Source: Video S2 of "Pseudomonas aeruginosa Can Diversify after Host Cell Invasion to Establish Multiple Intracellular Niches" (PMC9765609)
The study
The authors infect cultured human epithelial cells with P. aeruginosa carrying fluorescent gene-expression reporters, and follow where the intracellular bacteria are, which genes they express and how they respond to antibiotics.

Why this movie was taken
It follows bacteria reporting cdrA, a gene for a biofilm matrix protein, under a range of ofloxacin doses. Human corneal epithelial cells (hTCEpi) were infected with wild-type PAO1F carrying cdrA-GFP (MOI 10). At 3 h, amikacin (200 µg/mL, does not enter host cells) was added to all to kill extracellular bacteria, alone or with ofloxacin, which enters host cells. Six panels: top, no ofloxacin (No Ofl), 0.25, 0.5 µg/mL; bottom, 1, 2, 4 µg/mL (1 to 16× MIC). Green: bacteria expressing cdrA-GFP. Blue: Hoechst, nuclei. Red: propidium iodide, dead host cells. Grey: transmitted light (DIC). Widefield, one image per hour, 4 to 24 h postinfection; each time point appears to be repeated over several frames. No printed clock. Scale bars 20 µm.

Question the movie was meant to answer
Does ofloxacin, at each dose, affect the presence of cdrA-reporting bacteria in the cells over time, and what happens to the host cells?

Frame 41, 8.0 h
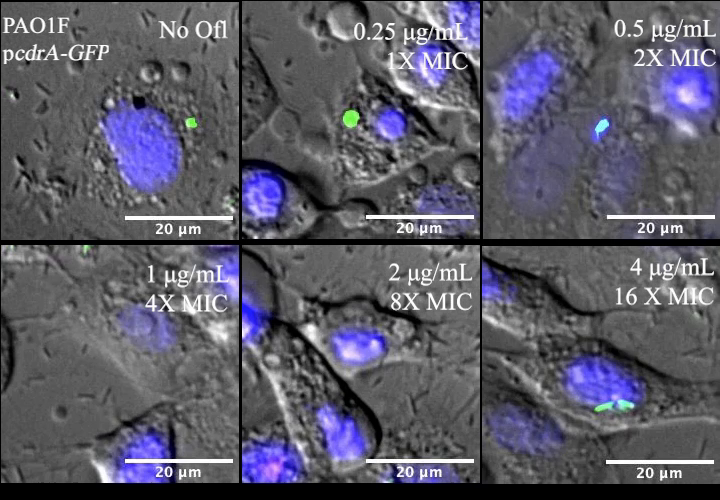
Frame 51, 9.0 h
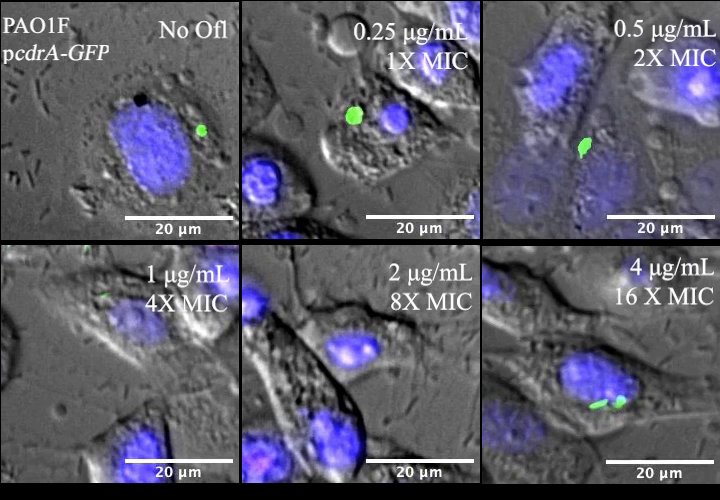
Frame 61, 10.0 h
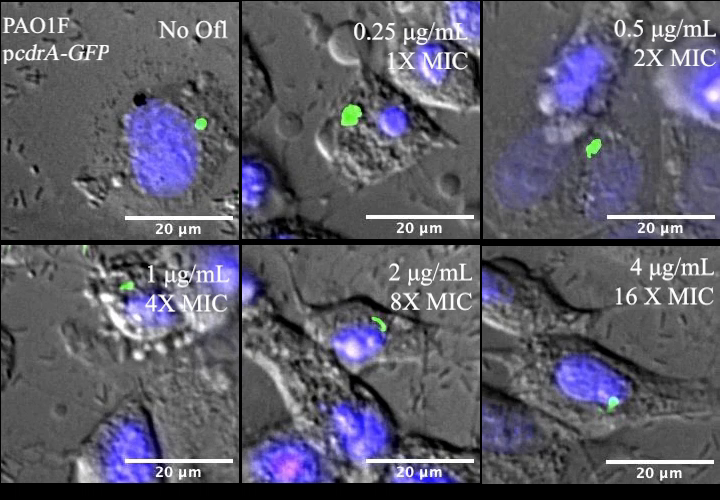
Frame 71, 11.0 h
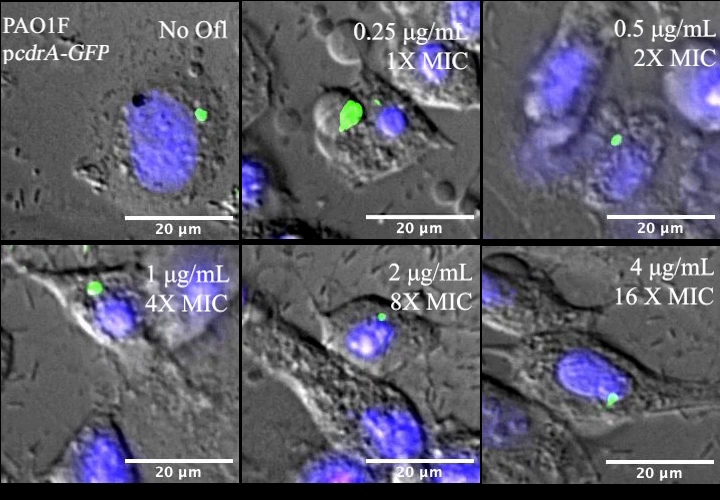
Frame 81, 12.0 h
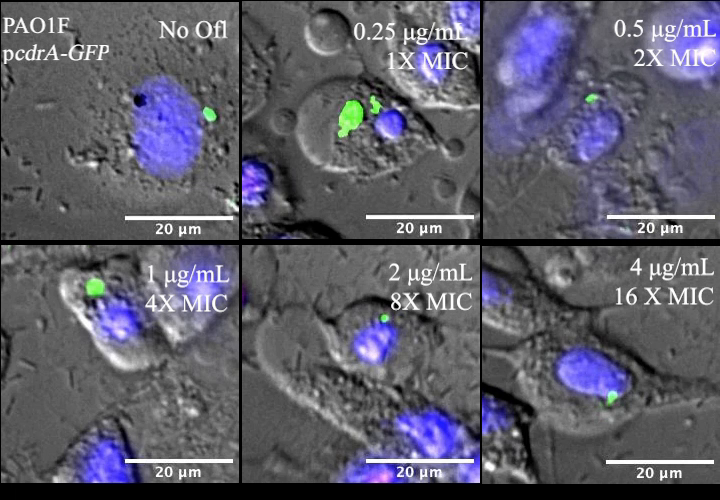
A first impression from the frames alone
Rods become round spots in separate doses within the same two to three hours. At 4 µg/mL two rods become one spot between 9 and 10 h; at 2 µg/mL a curved 3 µm bacterium becomes a round spot of about 1 µm by 11 h; at 1 µg/mL a rod rounds up by 11 h. The 2 and 4 µg/mL spots then keep their size to 24 h. Independent tilting would not be expected to coincide or to persist 13 h. A shared conversion to spheroplasts or another non-growing round form, six to eight hours after drug addition, would fit: a close relative of ofloxacin is known to produce spheroplasts (PMC10896071). The 0.5 µg/mL bacterium elongates again at 12 h, so tilting explains that one better.

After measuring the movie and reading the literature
Bacterial spots look rounder, but not in step
In drug-treated human cells two glowing bacteria change from rod to dot and stay dots, but three hours apart, while a third "rounding" looks like a filling compartment and an undrugged spot also turns round, so a shared drug-driven shape change is not shown.

Two bacteria in this movie do go from long to round and stay so. That several doses do it together, as a shared response to ofloxacin, does not survive measurement. The tests that would show a cause (depth stacks, a wall label, replicate fields) are not available.

The movie has 21 hourly images. At 2 µg/mL a curved rod appears at 10 h from nothing and is a round spot at 11 h; aspect ratio falls from 2.64 to 1.08 and stays at or below 1.16 to 24 h. At 4 µg/mL one of two objects vanishes between 9 and 10 h, but the survivor is a tapered comma (aspect ratio 1.53-1.65) until 13 h and round only from 14 h. At 1 µg/mL the object triples its displayed signal and reaches about 3.6 µm, too large for one rod rounding; a filling vacuole is the simple reading (inference), and the paper reads circular fluorescence that way.

The control was overlooked. The one untreated object is long at 7 h, round at 10 h, long at 12 h and round at 15 h, although it grows and probably holds several bacteria. In Movie S3 (delta-exsA) the one isolated object at 4 µg/mL never rounds from 8 to 18 h. Against my reading, a group of short rods at 2 µg/mL in S3 becomes dots at 14 h as the host nucleus takes up propidium iodide, while its neighbour elongates.

Tilt or depth is my leading reading for the two rods, at only about 50%. At 4 µg/mL rounding comes one image before propidium iodide, and the cell is then almost motionless, so an upright rod would stay upright. At 2 µg/mL the dot stays round for six hours in a moving host and is wider than the rod was, which fits tilt less well. Modelled widths (0.85 µm upright rod, 0.89 µm sphere; 0.96-1.08 µm measured) cannot separate them, and displayed signal falls about 30%, so partial loss is open too.

The source paper prints these cells at 6 and 12 h but counts presence, not shape. The nearest paper, PMC10896071, shows levofloxacin spheroplasts in culture that precede lysis; these dots persist.

The coordinated conversion is not real. A true round form in one or both bacteria remains possible (about 25%) and cannot be tested in single-plane widefield images. Confocal stacks with a wall label, scored blind with and without drug, would settle it.

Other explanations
1. Spheroplast or other true round form at 2 and/or 4 µg/mL (about 25%). FOR: both stay round 10-13 h; the 2 µg/mL spot widens; levofloxacin gives PAO1 spheroplasts; modelled width cannot exclude it (0.89 µm equal-volume sphere, 0.85 µm upright rod, 0.96-1.08 µm measured). AGAINST: no widening at 4 µg/mL; peak and total do not fit an ideal sphere either; published spheroplasts precede explosive lysis, these persist; S3 4 µg/mL object does not round (n = 1, likely 2-3 bacteria); micrographs after 3 h at 1 µg/mL show ovals with intact walls, but earlier than the event.
2. Partial lysis, collapse or a compact remnant, possibly tied to host death (about 20%). FOR: about 30% lower displayed signal; left rod and tail lost at 4 µg/mL; at 4 µg/mL rounding (14 h) is one image before propidium iodide, and in S3 at 2 µg/mL dots appear in the image where the nucleus turns positive. AGAINST: at 2 µg/mL in S2 rounding precedes propidium iodide by 7 h; signal then steady for about 10 h; display uncalibrated.
3. A different bacterium before and after (about 5%): hourly gap, one rod image at 2 µg/mL.
The 1 µg/mL object is separate: vacuole filling about 85%. FOR: growth to about 3.6 µm, AR near 1; the paper reads circular merged signal so. AGAINST: no membrane label; lysed bacteria leaking GFP into a vacuole would look alike.

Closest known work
PMC10896071 (nearest; passages opened): PAO1 and PA14 on agarose under levofloxacin lengthen, septate and form spheroplasts before explosive lysis; recA mutants form none. Same: species, drug class, round forms. Differs: no host cell; those lyse, these dots persist. Left as new: only that two vacuolar reporters stay as dots for 10-13 h, with cause unknown.
PMC9765609, source (passages and figures opened): round puncta read as vacuoles; no conversion reported.
PMC12407437 (passages opened): uropathogenic E. coli divide into coccobacilli in bladder cells, AR 1.29. Differs: species, no drug, arises by division.
PMC8102004 (passages opened): P. aeruginosa survives ciprofloxacin in bladder cells; no shape change in passages returned.
PMC4834629 (abstract in search only): explosive lysis in P. aeruginosa needs a prophage endolysin.

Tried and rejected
Spot width as a test of sphere versus upright rod: model cannot decide. Peak and summed green: display clipped, and neither ideal model fits. Persistence as proof: weakened by host death at 4 µg/mL, not at 2 µg/mL. S3 automatic shape list: clusters merge and change rank, so only the isolated 4 µg/mL object was used for AR; the 2 µg/mL group was judged by eye. S1 judged by eye at low zoom. Literature searches found no direct match.

